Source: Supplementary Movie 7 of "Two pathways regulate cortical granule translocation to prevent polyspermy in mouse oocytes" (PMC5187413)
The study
Cortical granules are vesicles made in the centre of the oocyte and needed near the plasma membrane by fertilization. The authors film them in live oocytes, using fluorescent Rab27a as their marker, and test which structures and motors take part in their movement.

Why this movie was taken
It is a fast, close-up example of granules filmed together with Rab11a vesicles, another vesicle type in the oocyte. No drug or inhibitory construct is mentioned. Green is Rab27a (cortical granules); magenta is Rab11a. The tags are probably GFP-Rab27a and mCherry-Rab11a. Three panels, apparently the same field: left, merge; middle, apparently Rab27a alone in grey; right, apparently Rab11a alone in grey. Frames are probably confocal projections of a few 0.65 µm sections. There are 21 frames, about 2.2 s apart; the printed clock (seconds:hundredths) runs from 00:00 to 43:20, about 43 s. No scale bar is visible in the frames supplied.

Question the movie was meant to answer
How do Rab27a spots and Rab11a vesicles move over time, relative to each other and to the oocyte cortex?

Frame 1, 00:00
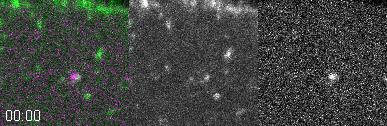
The oocyte is stocking its cortex with granules: Rab27a already lines the plasma membrane in a dense, clumpy band, while several separate Rab27a spots, probably single granules or small clusters, still lie in the cytoplasm beneath it. After fertilization, cortical granules fuse with the membrane and release contents, including the protease ovastacin, that modify the zona pellucida and block further sperm, so they must reach the cortex beforehand. Rab27a is a small GTPase on the granule membrane; in other cells, such as melanocytes, it recruits myosin Va through an adaptor.

Rab11a marks a different, recycling-type vesicle. Earlier work in mouse oocytes showed that Rab11a vesicles carry the actin nucleators Spire and formin-2, organise a cytoplasmic actin network and move outward along it using myosin Vb. A granule could therefore travel with its own motor, ride on a Rab11a vesicle, or be carried by the moving network.

Rab11a vesicles are sparse here: one is clear, with another at the field's edge. The clear one partly overlaps a Rab27a spot, slightly offset, which suggests two adjoining vesicles, though a delay between channels or overlap in depth could look similar. Most Rab27a spots have no detectable Rab11a partner. One frame cannot show whether the pair is attached; moving together would support that.

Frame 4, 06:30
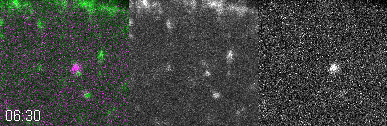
The Rab11a vesicle and its adjoining Rab27a granule have moved toward the cortex together. Over the first two intervals the granule hardly advances, while the Rab11a vesicle shifts outward just enough to leave the granule on its inner side. Between about 04:20 and 06:30 both make a similar, larger outward step, with Rab11a leading. The offset was already present while they barely moved, so a delay between channels is now a poor explanation, and the shared step supports physical attachment.

The neighbouring Rab27a spots only jitter and the cortical band stays put, which argues against bulk flow or drift of the whole oocyte. Probably myosin Vb on the Rab11a vesicle pulls along actin with the granule in tow, but a motor on the granule or local movement of a shared filament could also produce one step. A faint second Rab27a signal appears on the leading side of the Rab11a vesicle, possibly another granule or channel bleed-through.

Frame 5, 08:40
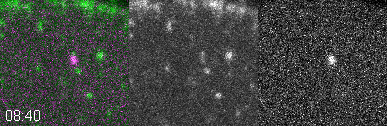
The Rab11a vesicle keeps running toward the cortex, but the Rab27a granule behind it falls back. Rab11a makes another outward step, its longest so far, while the trailing granule advances only about a quarter as far, so the gap between them roughly doubles. This weakens my earlier reading that their shared step showed attachment: either a link between them is loosening or stretching, or both were briefly moved by the same stretch of actin network.

The better candidate for cargo is now the faint Rab27a signal on the vesicle's leading side. It brightens and moves outward at least as far as Rab11a, stays partly overlapping it, and looks drawn out along the path. Its off-centre position makes bleed-through less likely, although a short delay between channels could place a moving signal ahead of its partner.

Nearby granules without detectable Rab11a barely move and the cortical band holds its place, so this remains local, directed transport, probably by myosin Vb on actin, though the motor is not visible here.

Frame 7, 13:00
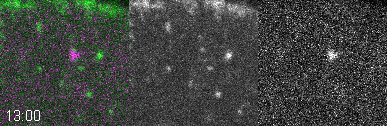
The Rab11a vesicle has slowed: it still creeps toward the cortex, but each step is now much shorter than its last run. If myosin Vb is driving it, the motor may be pausing or changing filaments in the actin network, though neither is visible here.

The small Rab27a granule on the leading side slows with it. At 10:50 the drawn-out signal resolves into two faint parts, one over the vesicle and one ahead; the one ahead then takes almost exactly the same short step as Rab11a, holding its distance. Because this offset persists while Rab11a slows, channel delay and bleed-through become poor explanations, and matched slowing is what attached cargo should show. The part over the vesicle is no longer distinct at 13:00, and a fainter spot well ahead, closer to the cortex, is visible in that frame only; either could be another granule crossing the focal plane.

The trailing Rab27a granule moves outward less than Rab11a and slips sideways, so its gap from the vesicle widens gradually. That fits an untethered granule better than towed cargo.

Other granules hold their places, so no bulk flow is apparent.

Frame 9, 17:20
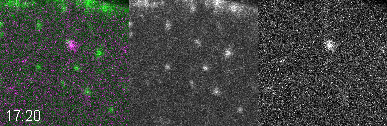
The Rab11a vesicle resumes its run toward the cortex, and the small Rab27a granule on its leading side goes with it. Until 15:10 the pair only creeps; then both make a much larger outward step, while the granule shifts around Rab11a's leading edge but stays partly overlapping it. Repeated starts together strengthen the case for attachment, with the swivel suggesting a flexible link, though two motors sharing one actin track could look similar. A slow-then-fast pattern fits myosin Vb pausing and re-engaging, which remains an inference.

The former trailing granule now looks independent: it slips sideways without net outward progress as Rab11a leaves it further behind. The fainter spot nearer the cortex is no longer distinct, so its fate is unknown.

Other granules without detectable Rab11a edge slightly outward together, perhaps through network movement or drift, but by only about a quarter of Rab11a's advance or less. Directed transport therefore still dominates the pair's motion.

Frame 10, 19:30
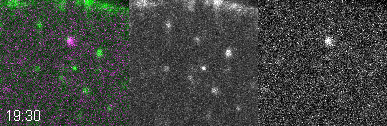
The Rab11a vesicle keeps running toward the cortex, and the small Rab27a granule goes with it, covering about three quarters of the same outward distance. The granule keeps its place on the vesicle's leading side, still partly overlapping it. Staying together through another directed step further supports physical attachment. Myosin Vb on Rab11a probably supplies the force, but a motor on the granule could contribute.

The former trailing granule makes no outward progress and slips sideways. Several other deep granules slip the same way by a similar amount, while brighter ones nearer the cortex hardly move. Its sideways motion is therefore probably a local shift of the surrounding cytoplasm or actin network, which cannot explain the pair's outward run.

One faint deep Rab27a signal without detectable Rab11a now lies noticeably closer to the cortex. It may be a granule moving independently or with a vesicle too dim to see, but a different granule entering focus is equally possible.

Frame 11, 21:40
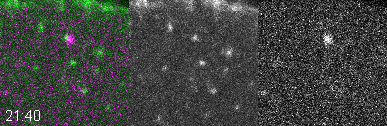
The former trailing Rab27a granule starts moving toward the cortex again, covering more than twice the outward distance of the Rab11a vesicle ahead of it and narrowing the gap. No Rab11a is detectable on it, so my earlier picture of a passively drifting, left-behind granule was too simple. It probably has its own motor, perhaps myosin Va recruited through Rab27a, but a Rab11a vesicle too dim to detect or a tug from the local actin network could also produce one such step.

The Rab11a vesicle makes only a short outward step. Its small Rab27a granule advances by a similar amount, brightens, and slides sideways around the vesicle, so it now lies more beside it than ahead of it, still partly overlapping. Staying in contact while changing side favours a loose attachment, or a granule rolling over the surface of a larger vesicle.

Several deep granules slip sideways with little outward progress, so the surrounding network probably still shifts locally. The isolated granule nearest the cortex moves slightly inward instead. These differing directions make uniform bulk flow an unlikely cause of the trailing granule's run.

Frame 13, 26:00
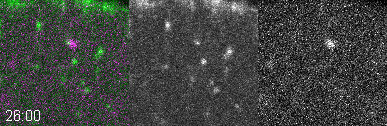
The Rab11a vesicle reverses and backs away from the cortex, taking its small Rab27a granule with it. Both slip slightly inward by 23:50, then take a larger inward step with some sideways movement. The granule stays in contact on the same flank of the vesicle, only slightly nearer the cortex than its centre, and so lies on the trailing side of this retreat. During the outward run it had been ahead; a channel delay should have kept it ahead in the new direction, so a shared turn-around is the strongest evidence yet for physical attachment, though a common track remains possible.

My earlier picture of steady outward transport was too simple. Myosin V walks one way along a filament, so the pair may have switched to a differently oriented filament, detached and recoiled, or been pulled by another motor; the movie cannot separate these.

The former trailing granule advances until 23:50, then slips partway back, with no detectable Rab11a. Its late retreat could reflect a local network tug affecting the pair too. The isolated granule nearest the cortex edges outward and the cortical band holds its place, arguing against bulk inward flow.

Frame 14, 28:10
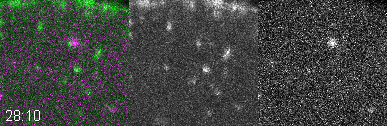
The former trailing Rab27a granule now makes the largest move, plunging away from the cortex and widening its gap from the Rab11a vesicle, with no detectable Rab11a on it. Most other granules shift slightly inward too, but by only about a quarter of that distance or less, so a small network movement or drift cannot account for the whole run. Probably its own motor is pulling it along an actin filament pointing inward, or tension on it was suddenly released.

The Rab11a vesicle's retreat has stopped: it slips sideways and edges outward. Its small Rab27a granule slips the same way only about half as far and moves slightly inward, so its centre passes from just nearer the cortex than the vesicle's to just deeper, on the same flank and still partly overlapping. That suits a flexible link better than a rigid one, though it does not prove attachment.

A second Rab11a vesicle appears deep in the cytoplasm, beside a faint Rab27a spot that was already there. It has probably entered focus, and one frame cannot show whether the two are attached.

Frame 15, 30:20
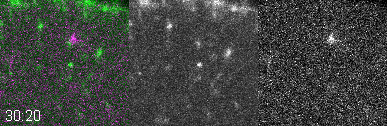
The former trailing Rab27a granule reverses again: it turns back toward the cortex and slips sideways even farther, still without detectable Rab11a. The brighter granules between it and the cortex hardly move, so bulk flow is not carrying it. Such quick reversals fit a motor changing filaments in a disordered actin network, or a granule tugged by local network movements; no single step tells these apart.

The Rab11a vesicle resumes outward movement with a modest step, but its small Rab27a granule stays where it was. It therefore ends on the vesicle's inner flank, with the gap slightly wider. That could be a flexible link swinging round before the granule is towed, but equally an early separation, so it does not add to the case for attachment. The first companion lagged similarly and was eventually left behind.

The second, deep Rab11a vesicle is dimmer, but a weak signal remains close to the same faint Rab27a spot. It has probably slipped partly out of focus, and neither moves enough to test whether they are attached.

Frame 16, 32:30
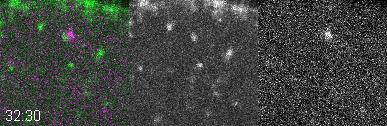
The small Rab27a granule catches up with its Rab11a vesicle, and both make a large step toward the cortex with a similar sideways shift. The granule advances about 40% farther than Rab11a, swinging from the inner flank to lie more beside the vesicle, still close against it. This weakens the early-separation reading from 30:20: the lag now looks more like slack in a flexible link being taken up as towing resumes. Myosin Vb on Rab11a remains the probable driver, though a motor on the granule could also explain its larger step.

The brighter neighbours, including the compact granule beneath the pair (probably the former trailing one), shift barely or slightly inward, so bulk outward flow is not carrying the pair.

Off to one side, a fainter Rab27a spot brightens and lies closer to the cortex by a similar distance. A dim Rab11a signal that has stayed in place there for several frames now lies just on its cortex-facing side. The granule may be meeting that vesicle, but a different granule entering focus is possible.

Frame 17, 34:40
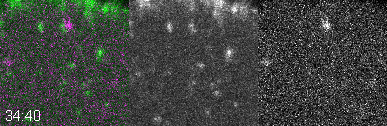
The Rab11a vesicle makes another long run toward the cortex, and its small Rab27a granule goes with it, covering almost the same distance with the same slight sideways shift. The granule stays beside the vesicle, its signal drawn out along the path, unlike the lag and catch-up of the last two intervals. That fits a link already pulled taut, so the pair moves as one unit, although two motors on a shared filament remain possible. Most other Rab27a granules, both deep and near the cortex, hold their places, so neither drift nor network flow explains the run. Myosin Vb on actin remains the probable driver. The pair is now level with the isolated granule nearest the cortex but has not joined the cortical band.

Off to one side, the dim Rab11a signal becomes distinct without moving, so this vesicle was already there and has probably come into better focus. The Rab27a spot that had approached it is now dimmer and deeper, about twice as far from it. Whether the granule fell back or a different one is in focus, this gives no sign of attachment there.

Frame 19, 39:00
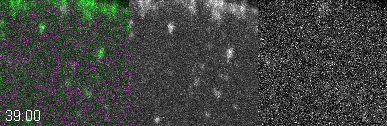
The Rab11a vesicle and its small Rab27a granule reach the cortex together. By 36:50 both make a long outward run of almost equal length, passing the isolated granule. By 39:00 a shorter advance brings them into a Rab27a patch already in the cortical band. Their close spacing through both steps supports the taut-link reading. Granules without detectable Rab11a stay nearly still, so bulk flow did not deliver the pair.

The patch brightens slightly as the granule's signal merges with it, so arrival there is likely, but docking cannot be seen. At 36:50 the Rab11a signal is lower at its peak but broader, with about the same total; by 39:00 only a faint haze holding roughly half the total remains. The vesicle may be spreading among cortical membranes, fusing, or leaving the focal plane; the plasma membrane here lies at the edge of the field, so these cannot be separated, and the fading says nothing about granule exocytosis.

The compact deep granule, probably the former trailing one, dims without travelling. Off to one side, the second Rab11a vesicle dims but stays where it was, in contrast to the travelling pair.

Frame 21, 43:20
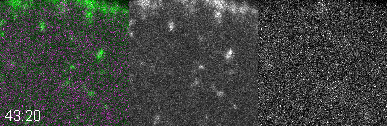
With the pair delivered, the subcortical cytoplasm is quiet: no Rab11a vesicle travels, and no Rab27a granule makes a sustained run toward the cortex. The two brightest isolated granules stay almost in place, and deeper ones only jitter or brighten and dim where they are, as expected for granules held in a fluctuating actin network or crossing the focal plane. Off to one side, the dim second Rab11a vesicle remains in place, now with a weak Rab27a spot against it; the two sit together without moving outward, so contact alone does not mean transport. Vesicle-linked transport looks intermittent, and four quiet seconds cannot show that granules need Rab11a to move.

Where the pair arrived, a faint Rab11a haze persists among the cortical granules. This slightly favours vesicle material lingering or dispersing there, but an out-of-focus vesicle remains possible. The Rab27a patch there becomes dimmer and more diffuse by 43:20, probably through granule rearrangement or focus change; it does not demonstrate exocytosis. The arriving granule cannot be identified, so its docking remains unproven.

Overall, the movie best supports one granule travelling with a Rab11a vesicle through pauses and a reversal, while the motor remains inferred.

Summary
The mouse oocyte delivers cortical granules to its membrane ahead of fertilization; this movie follows one probable delivery. At 00:00 Rab27a granules already line the cortex, while others lie deeper beside a bright Rab11a vesicle. The vesicle first moves outward with an adjoining granule (to 06:30), then leaves it behind (08:40). A smaller Rab27a granule on its leading side becomes the lasting companion. The two slow together to 15:10, run outward to 19:30, back away by 26:00, then, after a lag and catch-up (30:20–32:30), run to the cortex by 39:00. The Rab11a signal then spreads and fades, and the granule merges with a cortical patch. Most other granules jitter in place, so bulk flow did not carry the pair. In earlier work, Rab11a vesicles moved outward on an actin meshwork using myosin Vb (PMC7359353), which probably applies here, but neither actin nor motor is visible. At 43:20 a Rab11a haze remains at the arrival site, and a dim second Rab11a vesicle off to one side has not moved.

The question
Partly answered. One Rab11a vesicle and a small Rab27a granule move together toward the cortex, through slowing, a reversal and catch-up, for about 30 s. The clearest evidence is their matched slow steps to 13:00, joint run at 15:10–19:30, shared retreat to 26:00, and outward runs at 32:30–36:50. Their changing but close offset suggests two flexibly linked vesicles, although two motors on one actin track remain possible. Most Rab27a spots lack distinct Rab11a and make little net progress, though some take short steps. The sample is essentially one pair, so this movie cannot show how common such transport is, whether granules require Rab11a, or whether the granule docked. A later review of the field describes two routes in the mouse oocyte: myosin Va-powered movement along actin, and hitchhiking on Rab11a vesicles (PMC6531442). This pair fits the second.

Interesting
First, the original companion granule advanced only partway, then made quick outward and inward steps without detectable Rab11a (19:30–30:20). It may have its own motor, or be tugged by the actin network. The study's caption to another movie treats fast bursts that persist under myosin Vb inhibition as a hallmark of myosin Va, which makes a motor of its own plausible. I am fairly confident it moved, though its largest steps rely on linking one spot between frames, and unsure why. Faster volumetric imaging with labelled actin, and separate disruption of myosin Va and Vb, could distinguish these.

Second, the small granule moved from the vesicle's front to its flank (13:00–21:40), then lagged and caught up (28:10–32:30). The Rab11a signal is broader than the granule's, so the granule may swing on a flexible tether or roll over a larger vesicle or vesicle cluster; moderate confidence, because tracking is two-dimensional and signals are weak. Super-resolution imaging or correlative electron microscopy could look for a tether, and disrupting candidate linkers should separate pairs.

Third, Rab11a first broadened without losing total signal (36:50), then fell to a haze holding about half of it (39:00–43:20). The vesicle could have dispersed, fused or partly left focus; low confidence in any of these, because the membrane lies at the edge of the field. A pH-sensitive cargo reporter with imaging through the cortex's depth could test fusion, with a stationary-vesicle control for bleaching.

